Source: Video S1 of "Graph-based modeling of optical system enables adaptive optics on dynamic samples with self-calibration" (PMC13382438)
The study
The authors model a microscope as a differentiable graph and estimate optical aberrations and the object together from images taken with known added aberrations (phase diversity).

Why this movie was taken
To test the method on a living, changing sample. A 4 dpf zebrafish larva, paralysed and embedded in agarose, expresses nuclear-localised GCaMP6s in neurons (Tg(HuC:H2B-GCaMP6s); brighter when calcium rises). The brain was imaged by light-sheet at 200 µm depth. Left: 'Aberrated', the recorded images; a deformable mirror deliberately sweeps defocus in a triangular pattern, so blur here changes by design. Middle: 'Estimated time-varying object (L+S)', computed background in grey with the temporally varying component apparently overlaid in red. Right: that component (S) alone. Bottom row: blue box magnified. Scale bars 100 µm (top), 25 µm (bottom). The sequence has 22 images, 1 s exposure each, about 90 s in total; the label gives image number n, not time.

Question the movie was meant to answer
What does the estimated object look like compared with the recorded images, and does its fluorescence change during the sequence, and where?

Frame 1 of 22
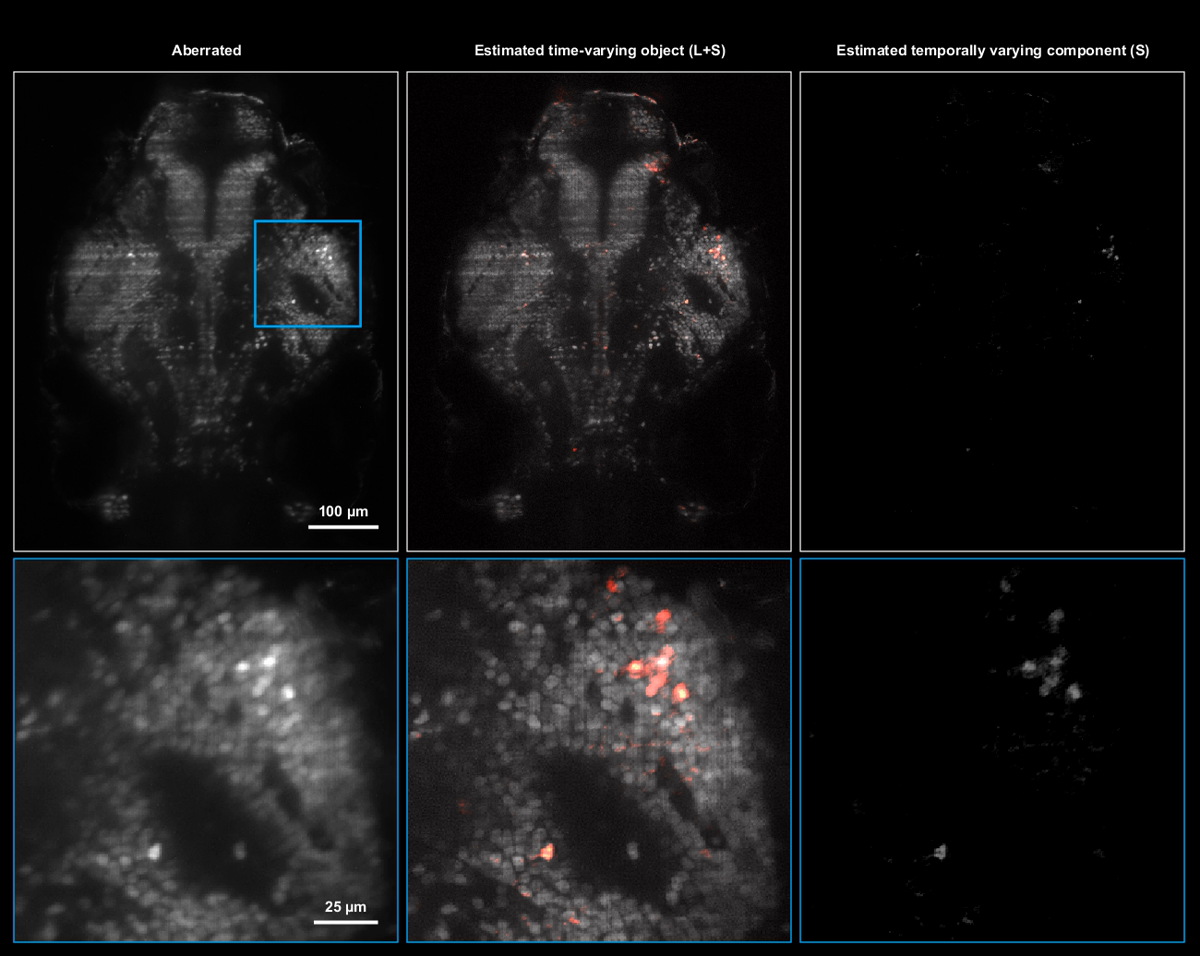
This is the brain of a living 4-day zebrafish larva, cut optically in a roughly horizontal plane with the forebrain toward the head and the hindbrain behind. Packed neurons flank the midline and fill two lateral lobes, probably midbrain including tectum. Because H2B holds GCaMP6s in the nucleus, each neuron appears as a rounded nucleus, while the dark pocket in the boxed lobe is probably mostly axon and dendrite neuropil, which lacks the reporter.

When a neuron fires, calcium enters its cytoplasm and spreads into the nucleus. Nuclear GCaMP6s is known to decay over about 3.5–4.1 s [PMC8154985], so images about 4 s apart can follow bursts but not single spikes. Paralysis prevents movement without silencing the brain, so ongoing activity can test whether the reconstruction separates calcium changes from the imposed defocus.

Most neurons now show modest, fairly even fluorescence, assigned to the background. The strongest S signal lies in a small cluster in the outer, headward part of the boxed lobe and in a cell beside the neuropil. Weaker S marks a hazy patch at the headward, outer end of the medial cell mass on the same side, a few cells in the opposite lobe and one hindbrain cell, so candidate activity is already scattered through the brain. Several cluster nuclei are also bright in the recorded image, which argues against a purely computed origin, and they are probably calcium-elevated. The estimate resolves individual nuclei that blur together in the recording. One frame cannot show whether calcium is rising or falling; faint, streaky S signal may be residual error.

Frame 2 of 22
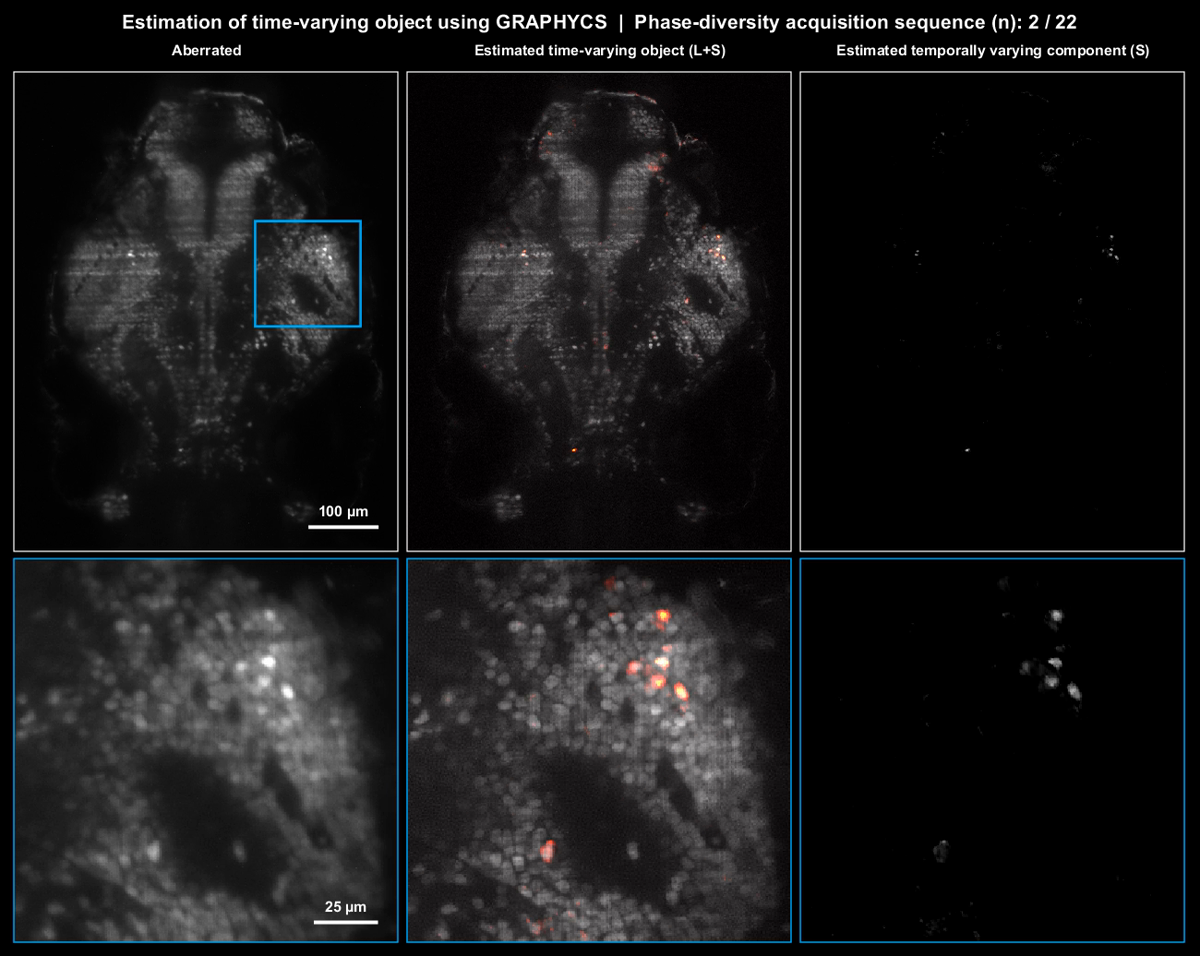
Neighbouring neurons in the boxed lobe are probably at different stages of their calcium responses, so the cluster is not behaving as one synchronous unit. The headward-most nucleus brightens in both S and the recording, probably because recent firing raised its calcium. A nucleus on the cluster's inner side dims, as does the isolated cell beside the neuropil, and two others stay bright. Fading over about 4 s suits the slow loss of nuclear calcium and its release from GCaMP6s after firing slows. Defocus alone would not readily brighten one cell while dimming its close neighbour, although nuclei at different depths could blur unequally.

Farther away, S strengthens in a single hindbrain cell and a small group in the opposite lobe, so the candidate activity is sparse and scattered; two images cannot show whether these cells are linked. Most nuclei remain steady. The streaky S signal near the neuropil has largely gone while nuclear spots sharpen, strengthening the suspicion that it was residual error.

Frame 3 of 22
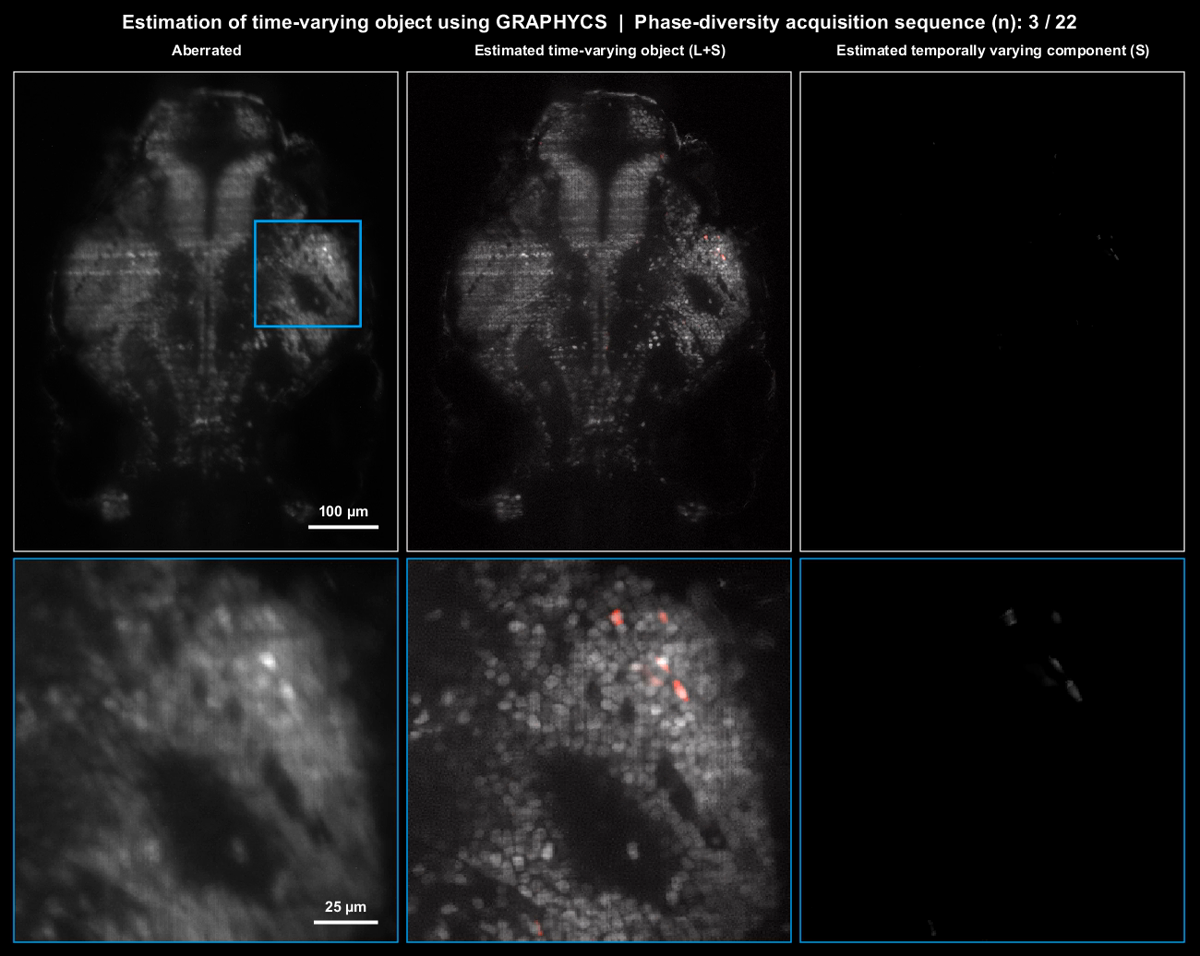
Most of the candidate active neurons now lose signal, and part of this is probably calcium falling. In the boxed cluster, the headward-most nucleus fades strongly and its neighbours weaken. S also disappears from the cell beside the neuropil, the opposite lobe and the hindbrain cell. With a decay time near 4 s, about a third of a response should remain after one image if firing stops. Complete loss in distant regions goes further than that, and it coincides with a much blurrier recording, so S probably misses weak remnants.

One neuron on the inner side of the headward-most cell does the opposite. Its S signal grows from a faint trace, and its nucleus also becomes brighter in the recording even though blur should dim it, so its calcium is probably rising while its neighbours' falls. The two persistently bright nuclei remain detectable there too, so their elevated fluorescence is better supported. The hindbrain cell carried S in both earlier images and was strongest in the second, which suits a short response that is now fading. Most other nuclei show no local change beyond the added blur.

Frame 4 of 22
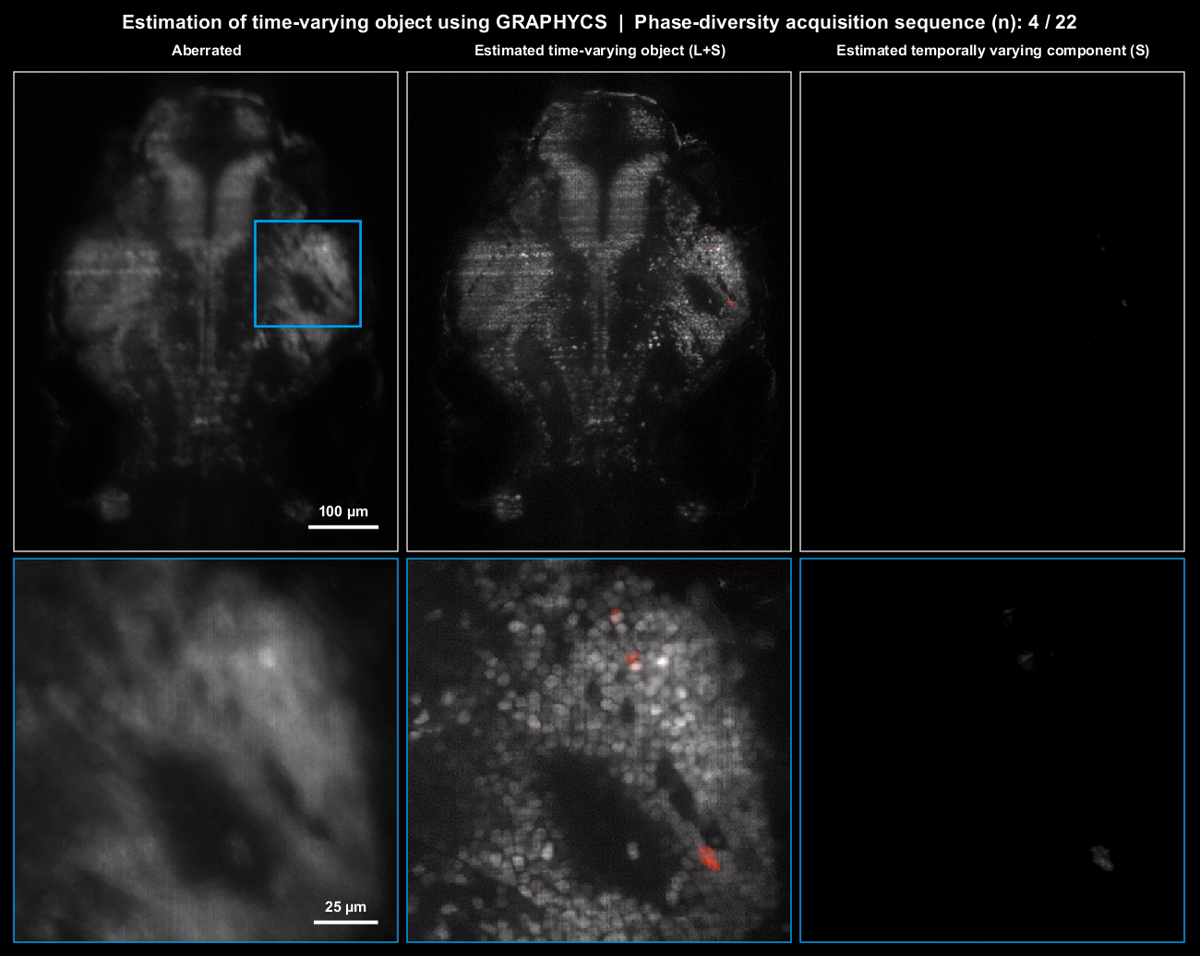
Activity in the headward cluster is probably subsiding unevenly, though this is the blurriest recording so far and weak responses could be missed. The elongated S signal on the cluster's outer side and the headward-most spot are gone, and the neuron whose S grew in the last image has weakened. Its rise was therefore brief, which suits a short burst better than sustained firing.

The brightest nucleus in the cluster still stands out clearly in the recording, but now with almost no S. The grey background has been the same in every image so far, so its brightness in the estimate cannot show whether its calcium is changing. High reporter expression or calcium raised since the first image could each keep it bright.

S strengthens slightly at a nucleus just inward of it, and a new patch appears at the tailward outer edge of the neuropil. That patch is larger than one nucleus, but the recording shows a faint, blurred brightening at the same place. A brief response in one or a few neurons, smeared by the defocus, is therefore likelier than pure reconstruction error.

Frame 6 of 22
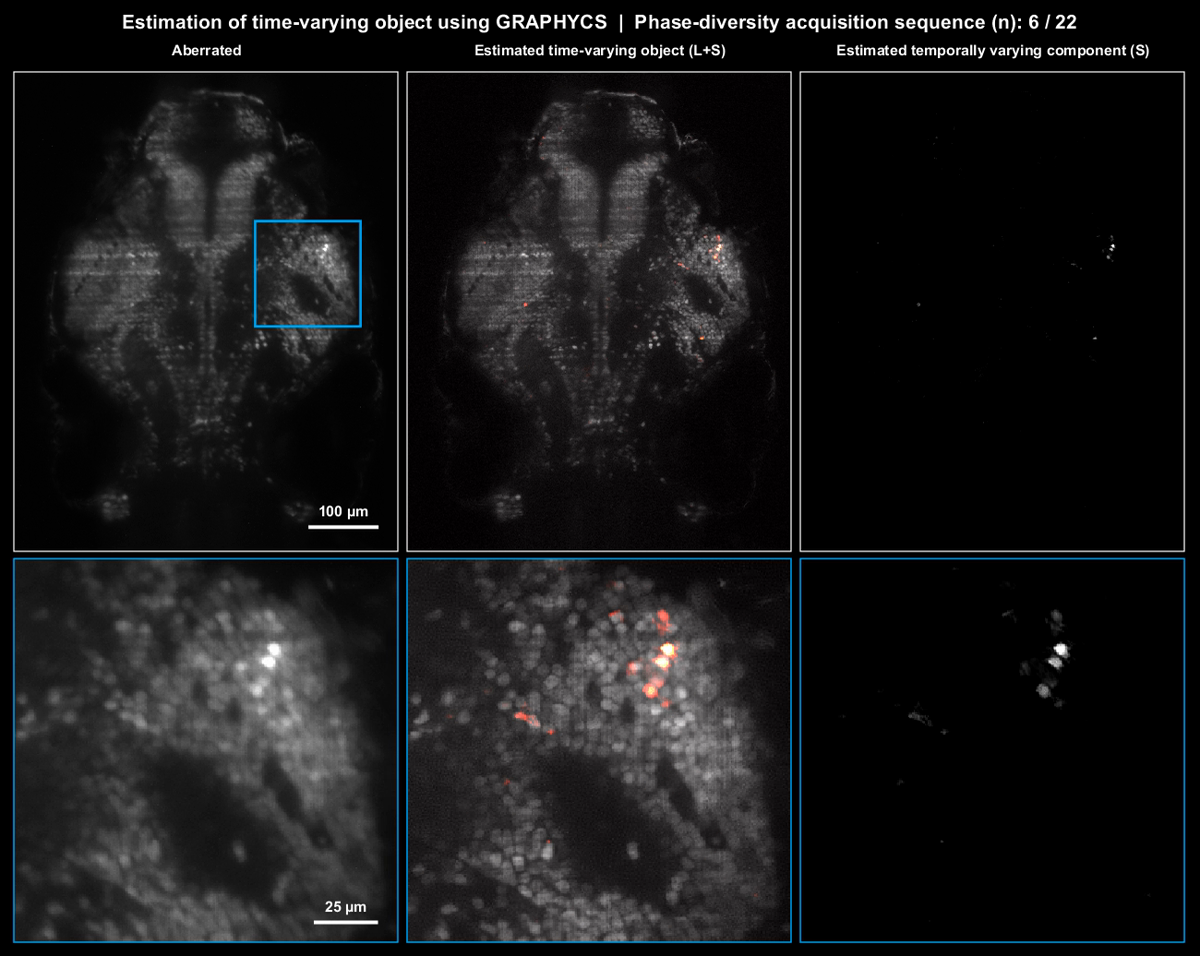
Neighbouring neurons in the headward cluster are probably firing in turn, perhaps driven by shared input or local connections. The sweep brings image 6 back to the focus of image 2, so the two can be compared directly. One nucleus headward of the steadily bright one is about 50% brighter in the recording than in image 2, and another on its tailward side about 30% brighter. An outer nucleus that was bright then has lost about a third of its fluorescence, and the headward-most has dimmed. Membership of the active group has therefore changed, and focus does not explain it.

The steadily bright nucleus matches its image 2 level, now with strong S. It also stood out in the recording at image 5, when S was nearly empty in the box, so S missed it then.

The tailward patch by the neuropil lasted one image, which suits a brief response decaying over seconds. A cell just tailward of the boxed region keeps its S over two images and is about 40% brighter than at image 2, while one neuron in the opposite lobe gains S and brightens by about a quarter. The weak streak on the neuropil's headward, inner side also brightens by about a quarter in the recording, so a neuron there probably responds as well.

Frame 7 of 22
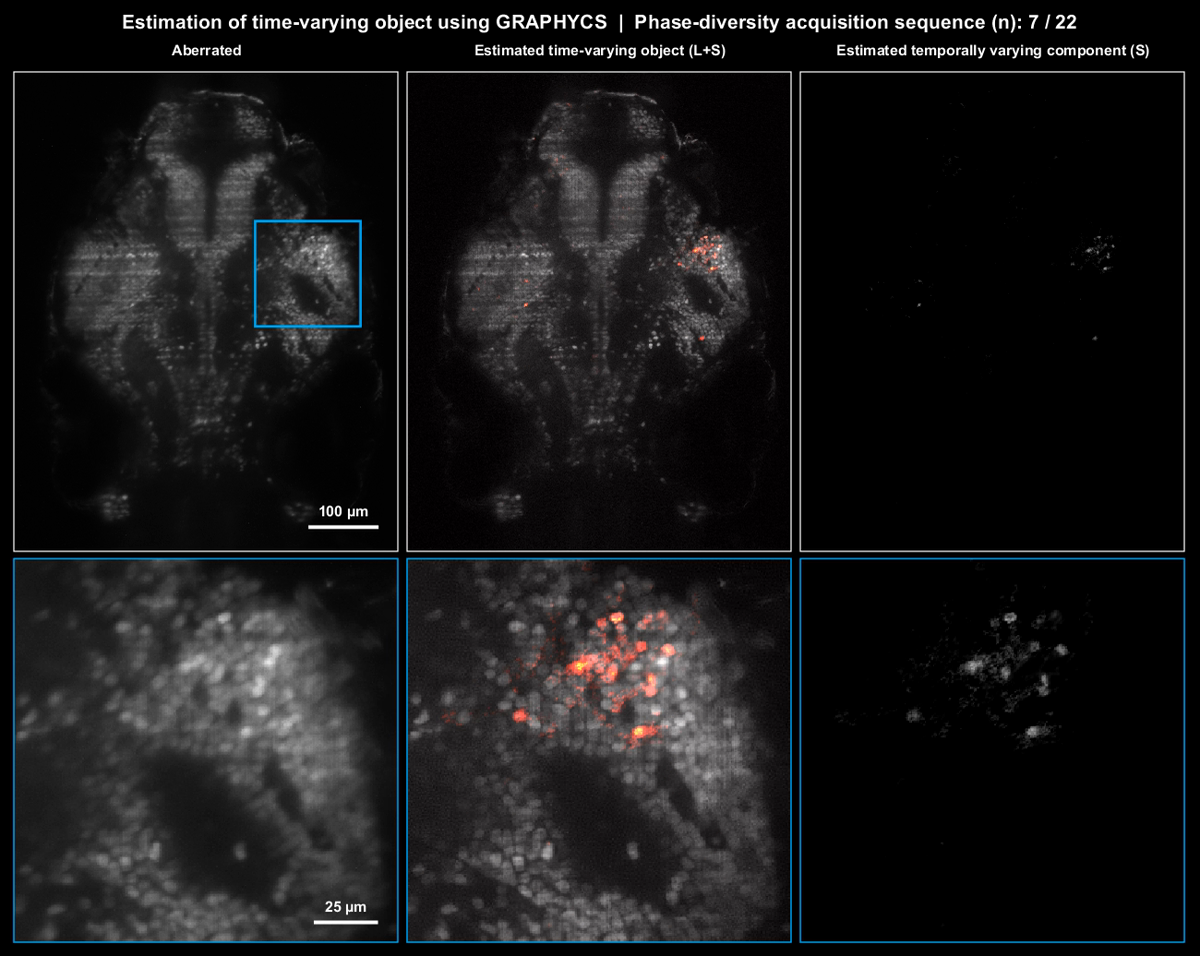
Activity has probably spread from a few neurons to a much larger group in the headward part of the boxed lobe. Within about 4 s, nearly 30 S spots appear, many in nuclei inward of the earlier chain and one bright spot on its tailward side. The sweep has returned to the focus of image 1, and at least a dozen headward nuclei are over 15% brighter than they were then, the strongest by about three quarters. Cells around the tailward neuropil do not brighten with them. This is a local calcium rise rather than an effect of defocus. Recurrent excitation or shared input could recruit such a group; spontaneous assemblies of neighbouring neurons are known in larval tectum [PMC6021757].

The chain's two brightest nuclei dim in both S and the recording, so those cells are probably past their peak as neighbours rise. Hazy S between nuclei cannot be cytoplasmic calcium, because the reporter is nuclear; it is probably reconstruction error or activity just outside the focal plane.

The spot headward of the neuropil is now compact and nucleus-sized, and its recorded brightness is over 40% above image 1, which strengthens the case for a responding neuron. The cell tailward of the box keeps its S for a third image, and the opposite-lobe neuron for a second.

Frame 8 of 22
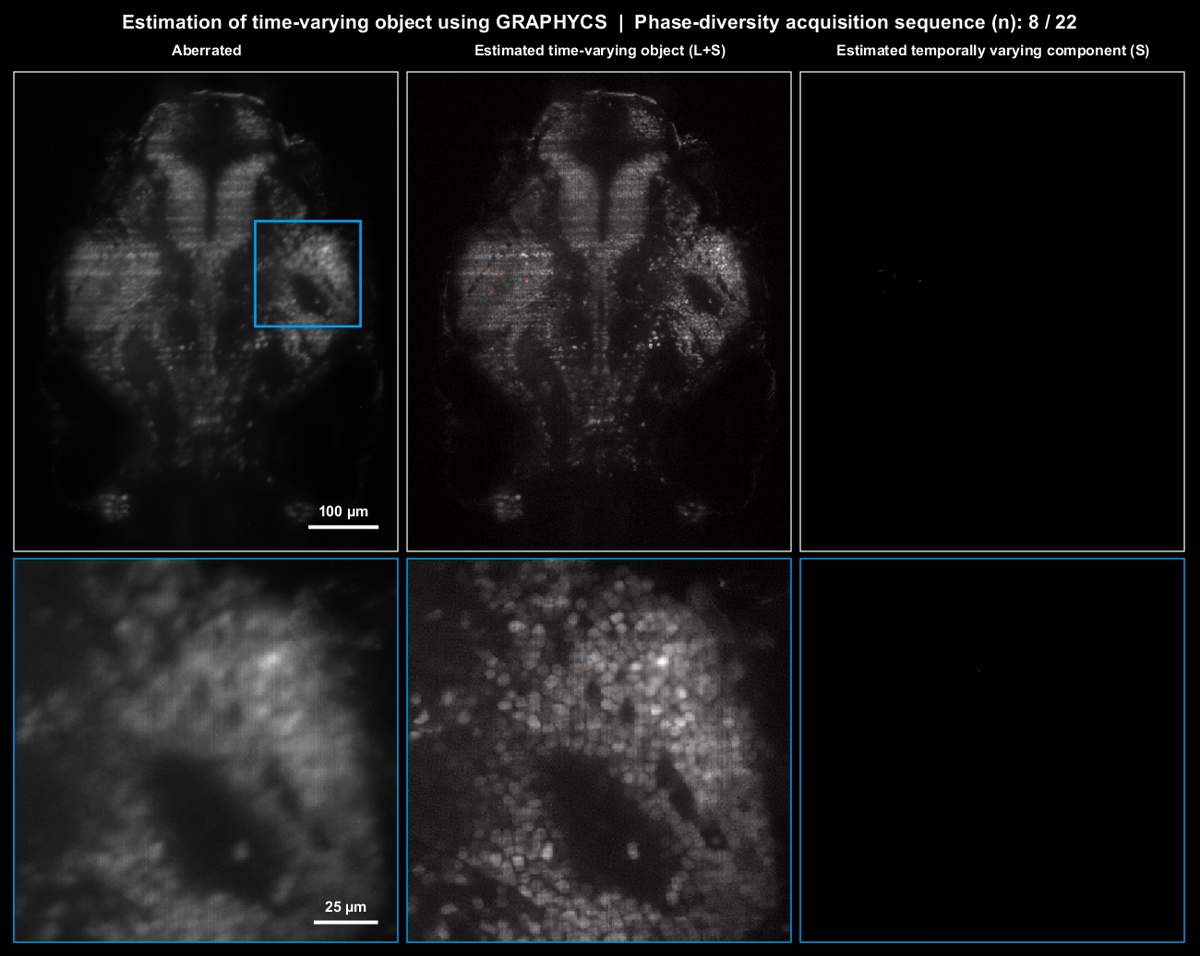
Most of the newly recruited headward neurons have probably stopped firing within one image. Nearly all their S signal vanishes, and in the recording the inner nuclei that stood out about 4 s ago no longer do. The chain's brightest nucleus still forms a bright, blurred patch with no S, so activity has faded unevenly rather than disappeared.

Nuclear GCaMP6s, decaying over roughly 4 s, would leave about a third of a response after one image. Such remnants, spread further by the renewed blur, probably fall below what S retains. Headward nuclei also look bright in grey, but this background is the same in every image so far. It cannot show calcium rising or falling, and the lost S signal has not been transferred into it. Loss of S, as in images 3–5, need not mean that every cell is silent.

The cell tailward of the box also loses S after three images, and the same explanation, a fading response too weak for S, probably applies. In the opposite lobe a few faint S spots remain, one of them in a nucleus that also had S at image 7. Persistence over two images makes that nucleus a candidate for a weak response.

